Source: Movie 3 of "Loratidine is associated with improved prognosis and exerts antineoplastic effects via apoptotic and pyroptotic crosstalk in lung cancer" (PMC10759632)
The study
The authors ask whether loratadine, an antihistamine, is linked to outcome in lung cancer patients, and test what it does to cultured human lung cancer cell lines and to tumours in mice.

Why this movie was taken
It is one of six live-imaging movies of scratch wound assays, a pair for each of three lines (A549, PC9, HCC827), used as a test of cell migration and cell state. By file order this should be PC9 cells, but the file itself does not name the line. The text does not say which movie of the pair is the control and which has loratadine, so the treatment here is unknown. Elsewhere in this part of the study, the comparison is solvent (DMSO) against a moderate dose (IC50). Single panel, greyscale transmitted light, no fluorescent marker visible. The cell-free strip down the middle at the start is the scratch. The printed clock (h:min:s) runs from 0:00:00 to 72:00:46; the frame interval is not stated. The scale bar appears to read 1000 µm.

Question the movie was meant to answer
How do the cells and the scratched gap behave over 72 h?

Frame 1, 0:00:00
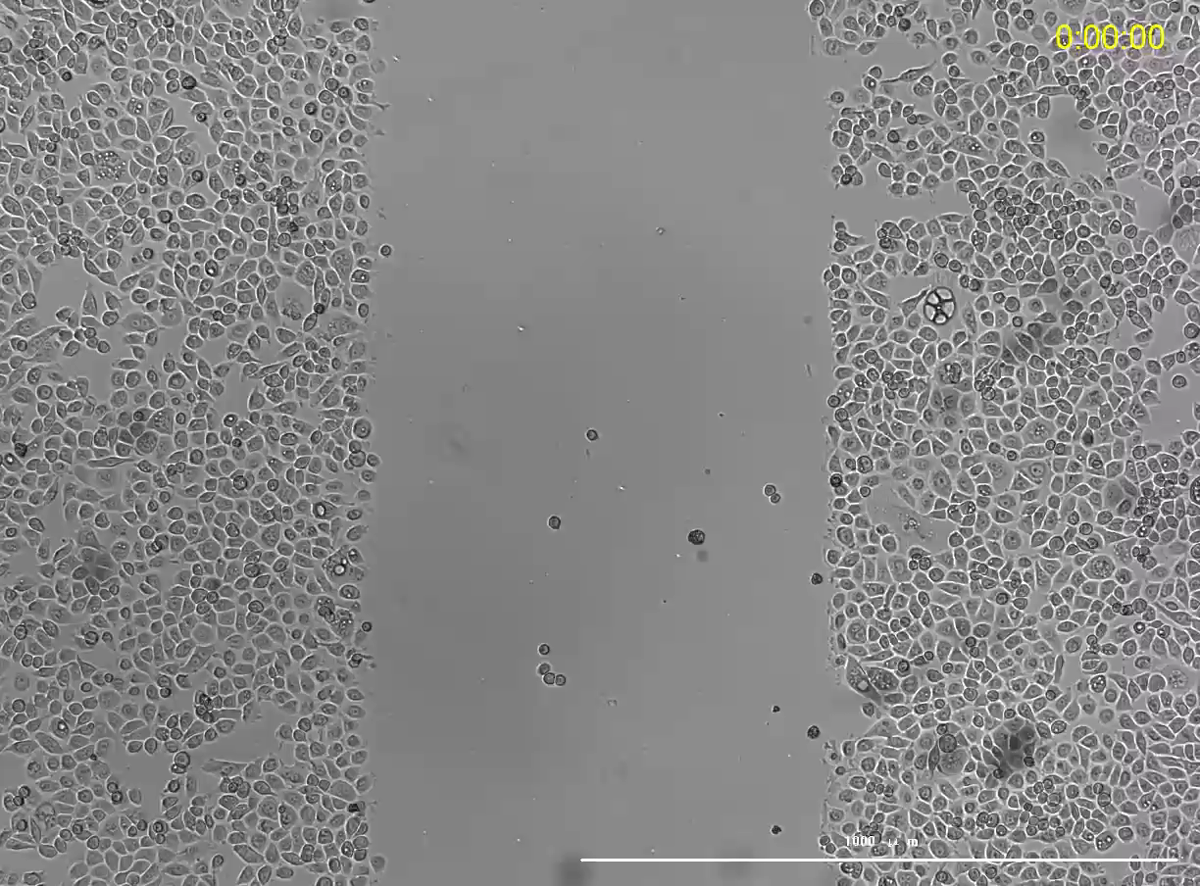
These are human lung adenocarcinoma cells grown as a sheet, probably PC9, a line whose growth and motility are driven largely by a mutant, constitutively active EGFR. Scratching takes away neighbours on one side. In other epithelial cultures, the freed edge cells then polarise toward the open space, push out actin-driven lamellipodia, grip the substrate through integrins and pull followers along by cell-cell junctions. Closure can also come from proliferation behind the edge, and it fails if cells lose adhesion or die, so over 72 h the gap reports the balance of migration, division and survival. Whether these cells face loratadine or solvent is unknown.

At time zero the wound is fresh: a gap of roughly 0.75 mm, by the scale bar, with straight margins and no broad lamellipodia, so the edge cells have not visibly responded yet. Behind them most cells are attached, polygonal and closely packed, with visible nuclei, and a few are much larger and flatter. The sheet is not fully confluent; bare patches give inner cells free edges too. Scattered round, refractile cells could be mitotic, loosely attached or dying, which one frame cannot separate. The few round cells in the gap were probably dislodged by the scratch.

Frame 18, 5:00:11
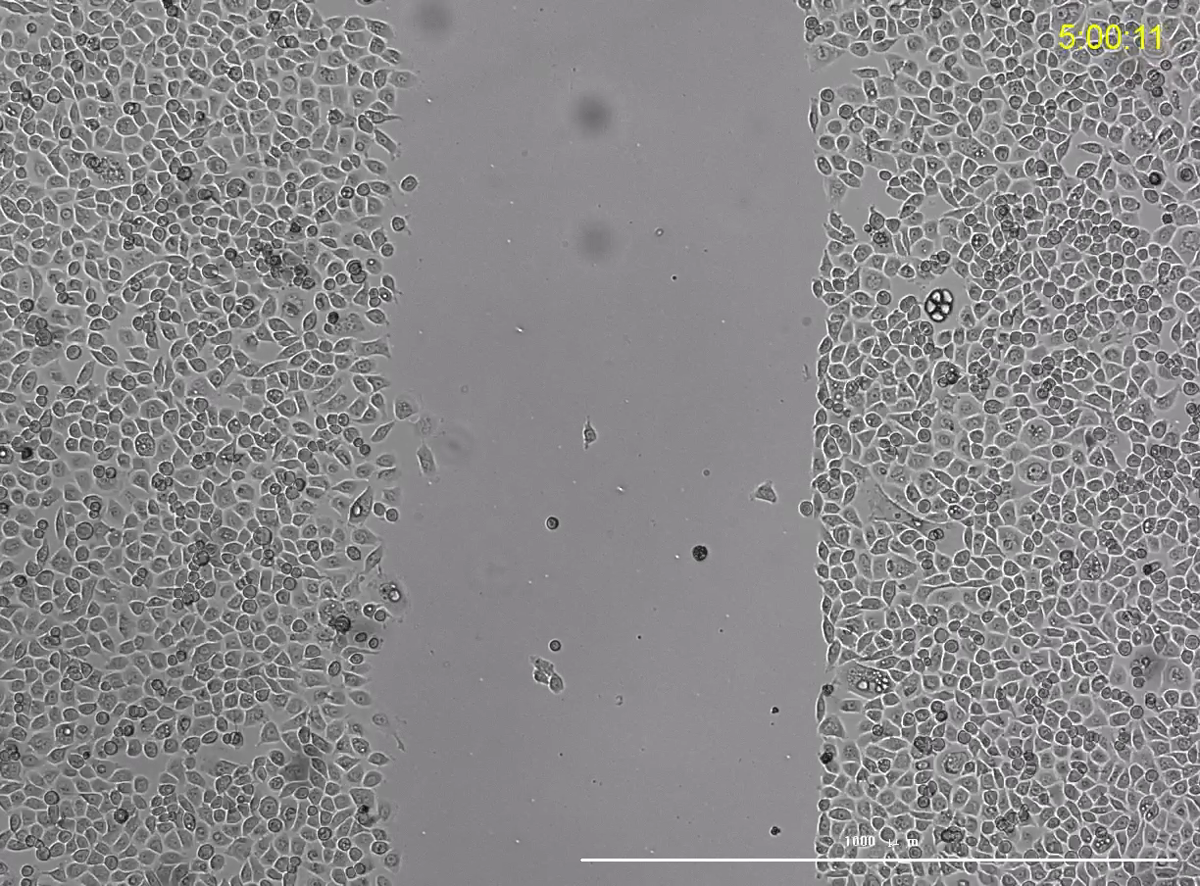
The sheet is healing slowly, and more by packing its own holes than by invading the wound. The gap has narrowed from about 770 to 720 µm, about 5 µm/h per margin, while the bare patches behind both edges have largely filled. Spreading and short-range crawling probably do most of this, but division already contributes: a round cell in one margin becomes a pair between 2 and 3 h.

The two margins behave differently. On one side, edge cells have flattened lengthwise along the wound from about 2 h, forming a smooth, nearly continuous border. That fits cells still held by their junctions, perhaps with a contractile actin cable, but actin is not labelled. On the opposite side the border is ragged, with pointed cells reaching outward and a few flat ones lying ahead of the sheet.

Several rounded cells in the gap have attached and become angular or elongated, so they were viable and can grip the substrate. Others stay round; the darkest has shifted slightly and is probably loose or dying.

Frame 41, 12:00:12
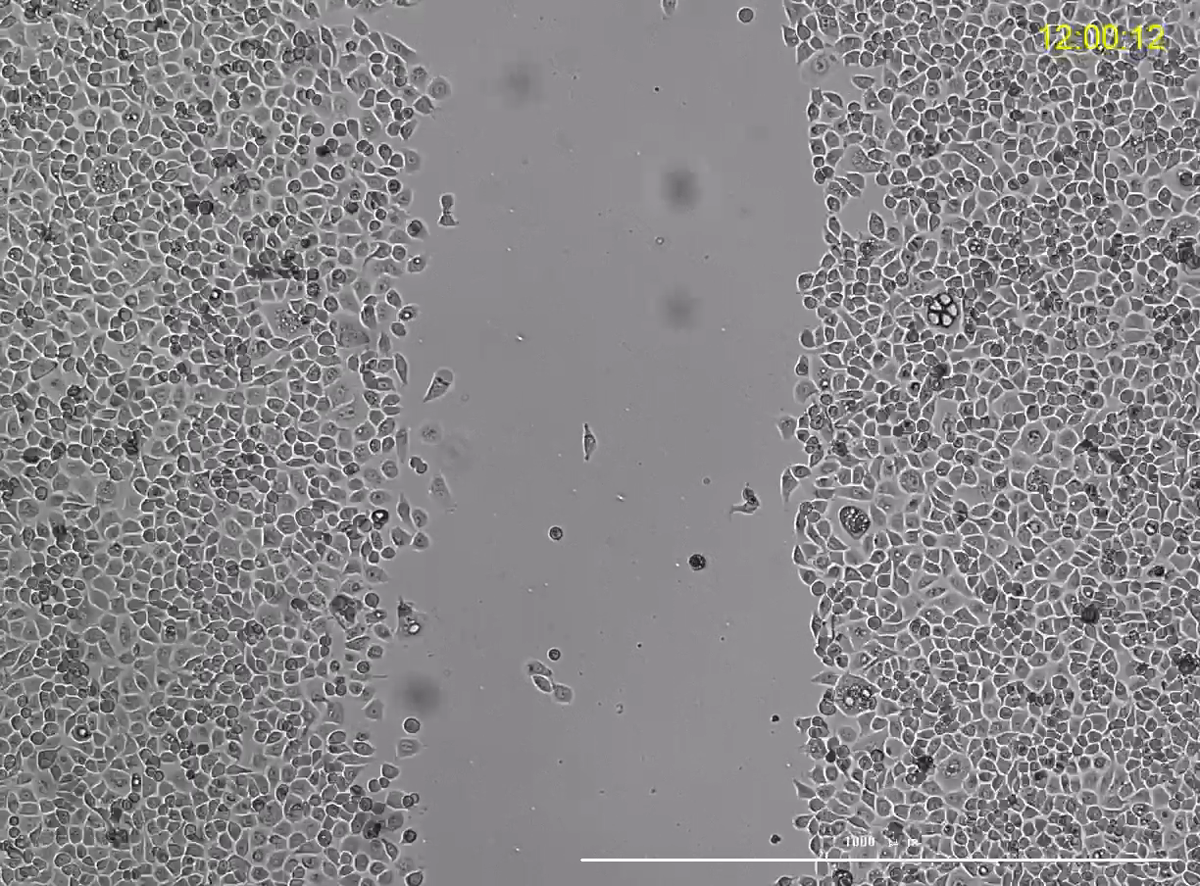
The sheet is still advancing slowly, at about 5 µm/h per margin, with the gap down from roughly 720 to 645 µm and no burst of migration. Division is adding cells at the edges themselves, and cells behind are more tightly packed, although crawling into remaining spaces could also pack them. On the smooth margin a round edge cell becomes a pair by 7 h, and both daughters spread by 8 h; on the opposite side a detached cell, round at 9-10 h, is replaced by a joined pair at 12 h.

The smooth margin has roughened: from about 8 h individual cells protrude from it, some pointed or flattened. This weakens my earlier cable suggestion; any junction-based restraint there was temporary. On the opposite side, edge cells are more loosely spaced and a few are detached ahead of the sheet.

Near the formerly smooth margin, a spread cell rounds up by 6 h and is unevenly lobed at 7 h, leaving a dark granular body beside a spreading cell at 9 h. Blebbing, or a division that damaged one daughter, would fit. Isolated cells in mid-gap elongate yet barely travel, so adhesion alone is not producing effective migration.

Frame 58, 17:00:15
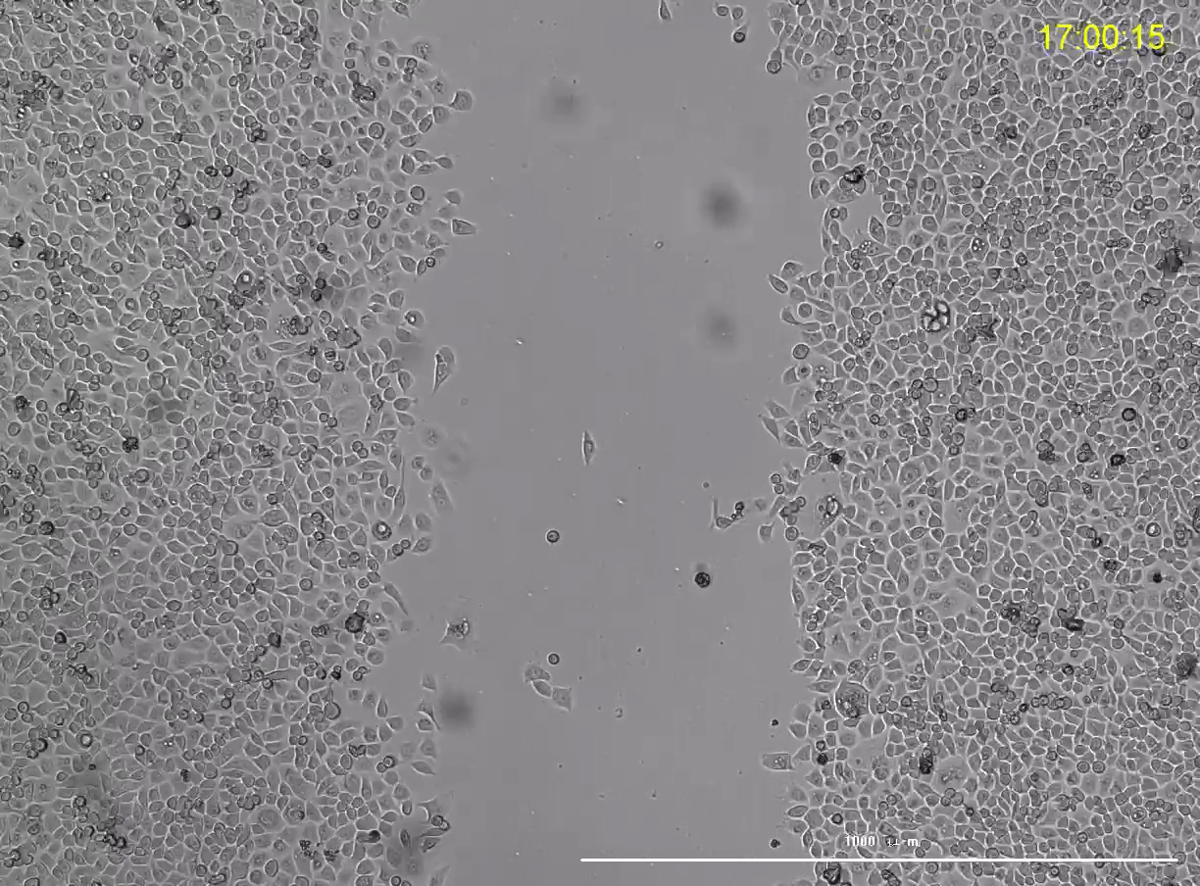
The wound keeps closing at roughly the same slow pace, from about 645 to 600 µm (4-5 µm/h per margin), but advance is becoming uneven and depends more on individual cells or small groups. On the formerly smooth margin, clusters of pointed cells now project partway along the wound, while cells nearer one end hardly advance; small cells there have almost reached a detached cell ahead of the sheet. This fits local loosening of neighbour contacts with crawling, though division could supply some cells.

On the opposite margin, a flattened cell leaves the edge and travels about 80 µm, ending star-shaped and isolated. It outpaces the sheet, so at least some cells can migrate. The mid-gap spindle cell hardly moves and the round cells remain round.

Clumps of rounded cells stand out over the packed sheet. They may be mitotic, extruded or dying, and changing focus makes any increase uncertain. A few large cells hold vacuole-like compartments, too rare to indicate the treatment.

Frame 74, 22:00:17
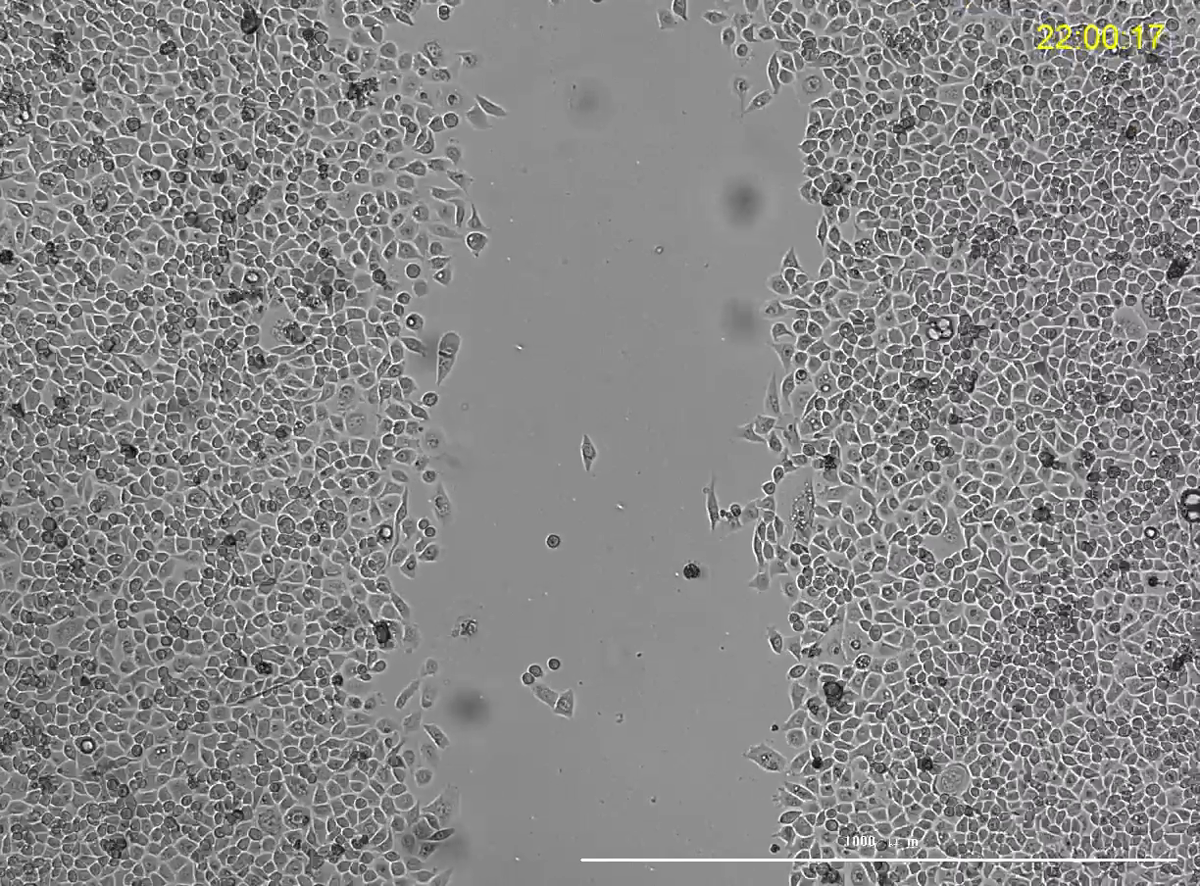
The wound is still closing slowly, from about 600 to 555 µm (roughly 4-5 µm/h per margin), through scattered pioneers more than a coherent front. Pointed cells extend from both margins, and beside the formerly smooth one a detached cell has stretched into a spindle along the wound, so elongation does not always mean inward travel. Smaller, tightly packed cells far behind that edge suggest proliferation or crowding, though focus sharpens their borders.

Fates are diverging. The star-shaped cell that left the opposite margin flattens at 18 h, stretches into a spindle at 19 h, then withdraws its arms by 20 h, leaving a granular, vacuolated centre at 22 h. Its polarity is short-lived; it may be failing, or it may have a lamella too thin to see well. A larger vacuolated cell behind the formerly smooth edge flattens and elongates, so vacuoles do not necessarily signal imminent death.

In the small mid-gap group, one spread cell at 21 h is replaced by two small round cells at 22 h, almost certainly a division. The solitary spindle cell still barely moves. None of this identifies the treatment.

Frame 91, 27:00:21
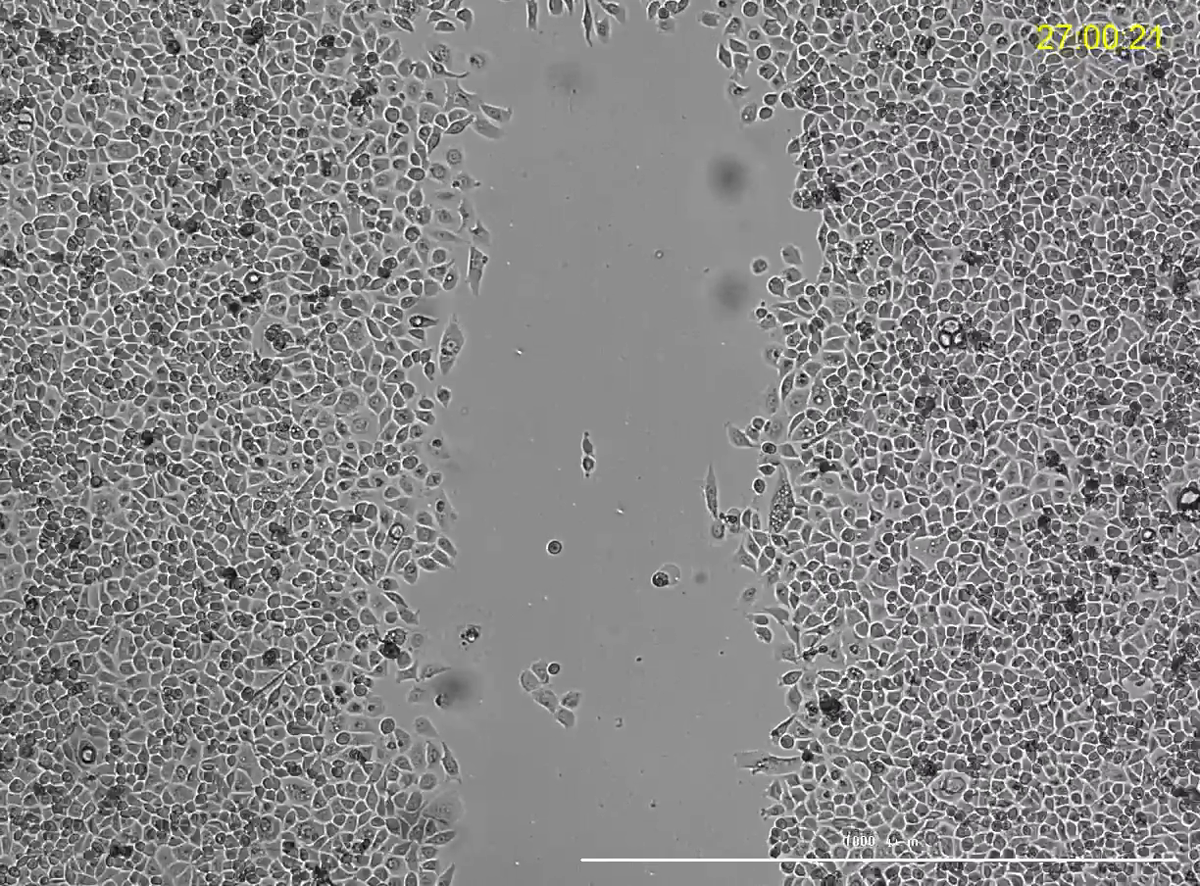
Isolated cells in the wound keep dividing, while the sheet advances slightly more slowly: the gap narrows from about 555 to 525 µm, roughly 3-4 µm/h per margin. The solitary mid-gap spindle cell rounds up by 26 h and is a joined pair lying along its old long axis at 27 h, almost certainly a mitosis. It can proliferate without having travelled. In the small group nearby a second spread cell gives a round pair at 23 h, and all the daughters have flattened again within about two hours.

Edge cells keep stretching along the wound as often as across it, though one flat cell on the formerly smooth margin extends a broad, lamella-like front inward. The large vacuolated cell also shifts toward the gap, still alive. At one end of the strip, a file of cells enters from beyond the field, only slightly helped by a slow shift of the field, so closure may be further along there.

The darkest round cell develops a pale balloon-like bleb from about 24 h, a sign of injury or weakened cortex. The former star-shaped cell's centre tightens, but traces of a thin outline remain around it, so its death is not certain.

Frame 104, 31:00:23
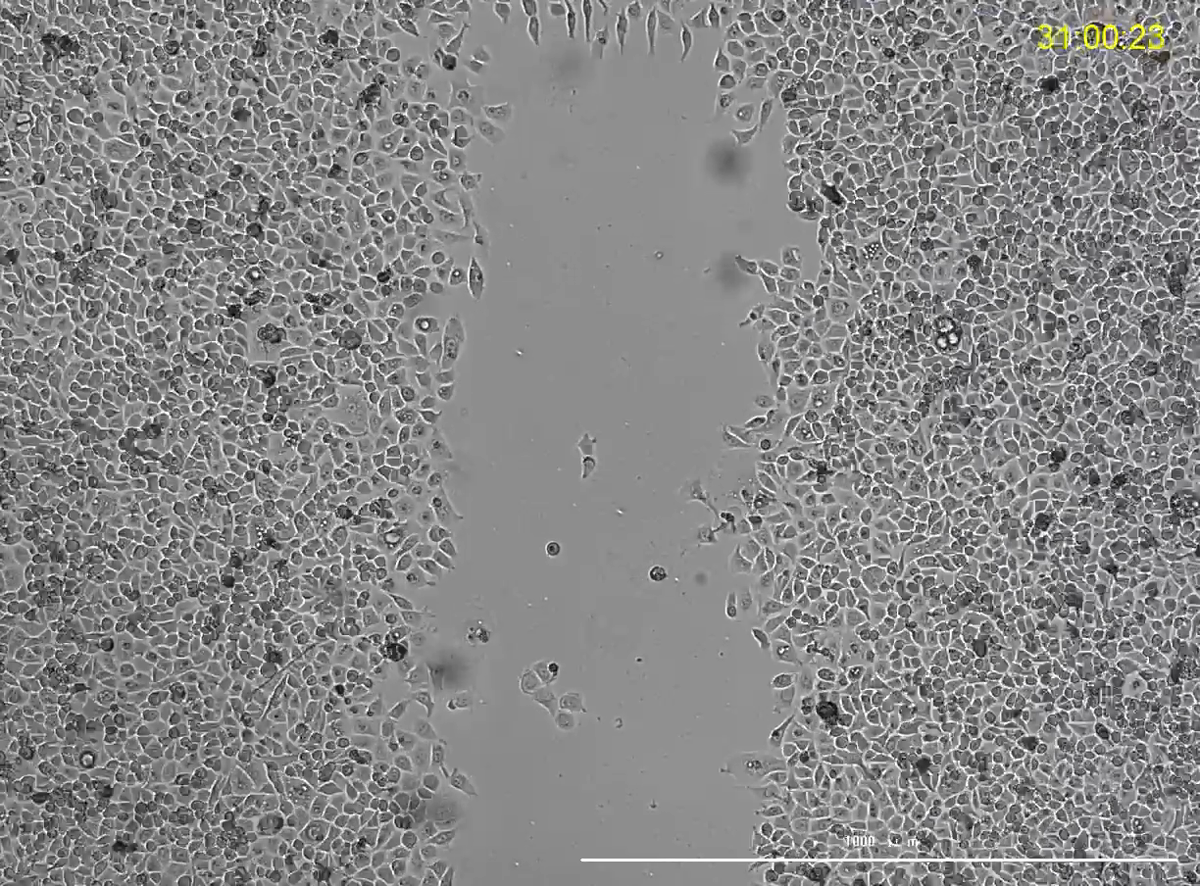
The sheet still closes at only about 3 µm/h per margin, the gap falling from roughly 525 to 500 µm, with both margins moving. The fastest cells enter from the end of the strip: they now form a row of parallel spindles pointing into the wound and advance about 8-9 µm/h. Cells there can polarise and crawl, so slow closure probably reflects poor coordination at the long margins rather than a general loss of motility. On the formerly smooth margin, several rounded edge cells spread and become pointed, so their rounding was reversible.

The mid-gap daughters flatten and take separate shapes while staying in contact, confirming division. The large vacuolated cell shortens by 28 h and then flattens: its vacuoles scatter over a wider, fainter area at 30-31 h. That looks more like a very thin spreading than a collapse, though its outline is hard to follow.

The darkest cell loses its bleb and stays whole, so the bleb was not the end of it. The former star-shaped cell's centre becomes lobed, perhaps fragmenting.

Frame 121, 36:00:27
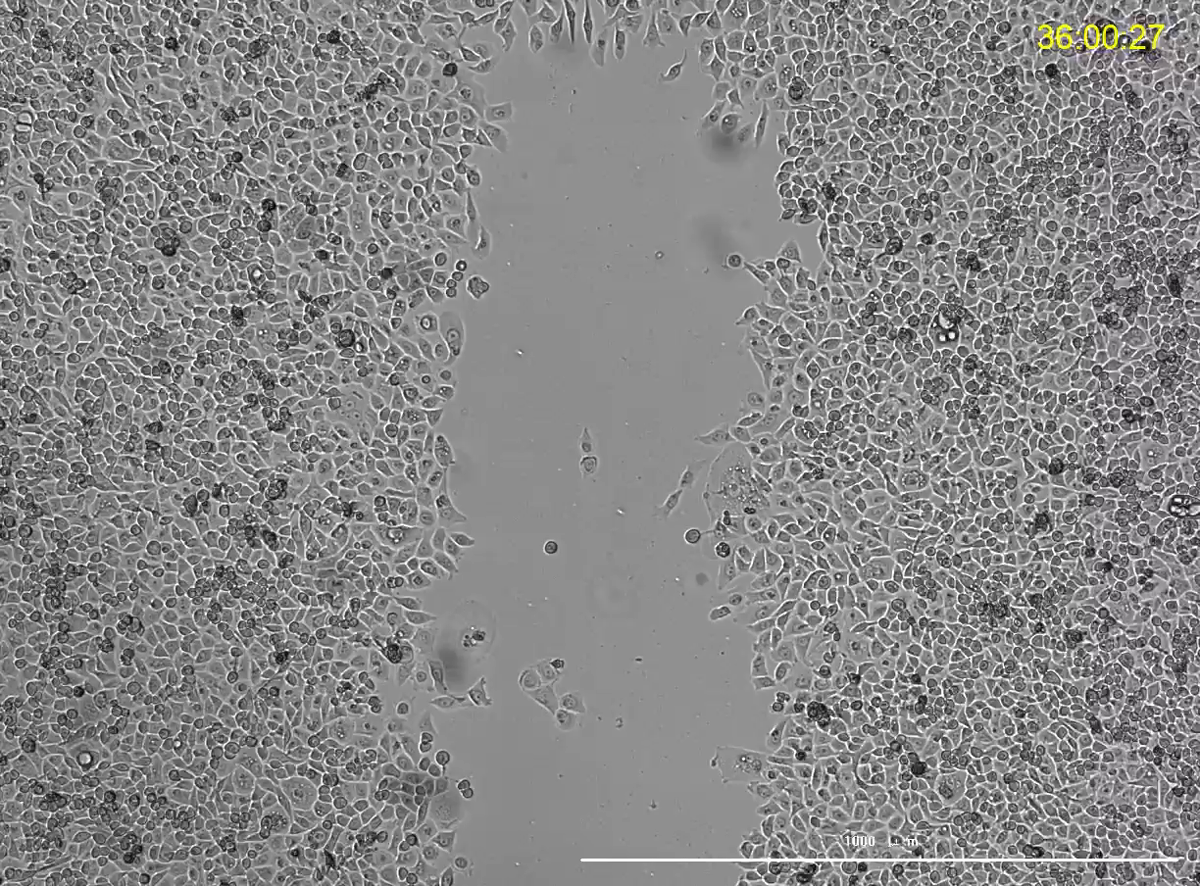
The edge cells are dividing repeatedly while the sheet closes only a little further, from about 500 to 480 µm, roughly 2-3 µm/h per margin. The detached spindle beside the formerly smooth margin flattens, rounds up at 34 h and is a joined pair at 35 h that stretches into two spindles by 36 h, almost certainly a division. Other cells in the same margin and several on the opposite one round up and become pairs between 32 and 36 h, including a pointed cell that had been leading ahead of the sheet. Crawling cells therefore pause to divide, and added cells do not by themselves push the edge forward quickly.

The row of spindles entering from the end of the strip has slowed, so its earlier polarised advance was not sustained. The vacuolated cell is now a very broad, flat cell with a clear outer border at the formerly smooth edge, showing that it is alive and spread. A thin skirt has become plain around the former star-shaped cell's granular centre, so that cell too may still be attached, though a flat neighbour covering remains could look similar.

One granular round cell shifts about 110 µm to the formerly smooth margin without spreading, so drift or tugging is likelier than crawling. The mid-gap daughters remain in contact and barely move.

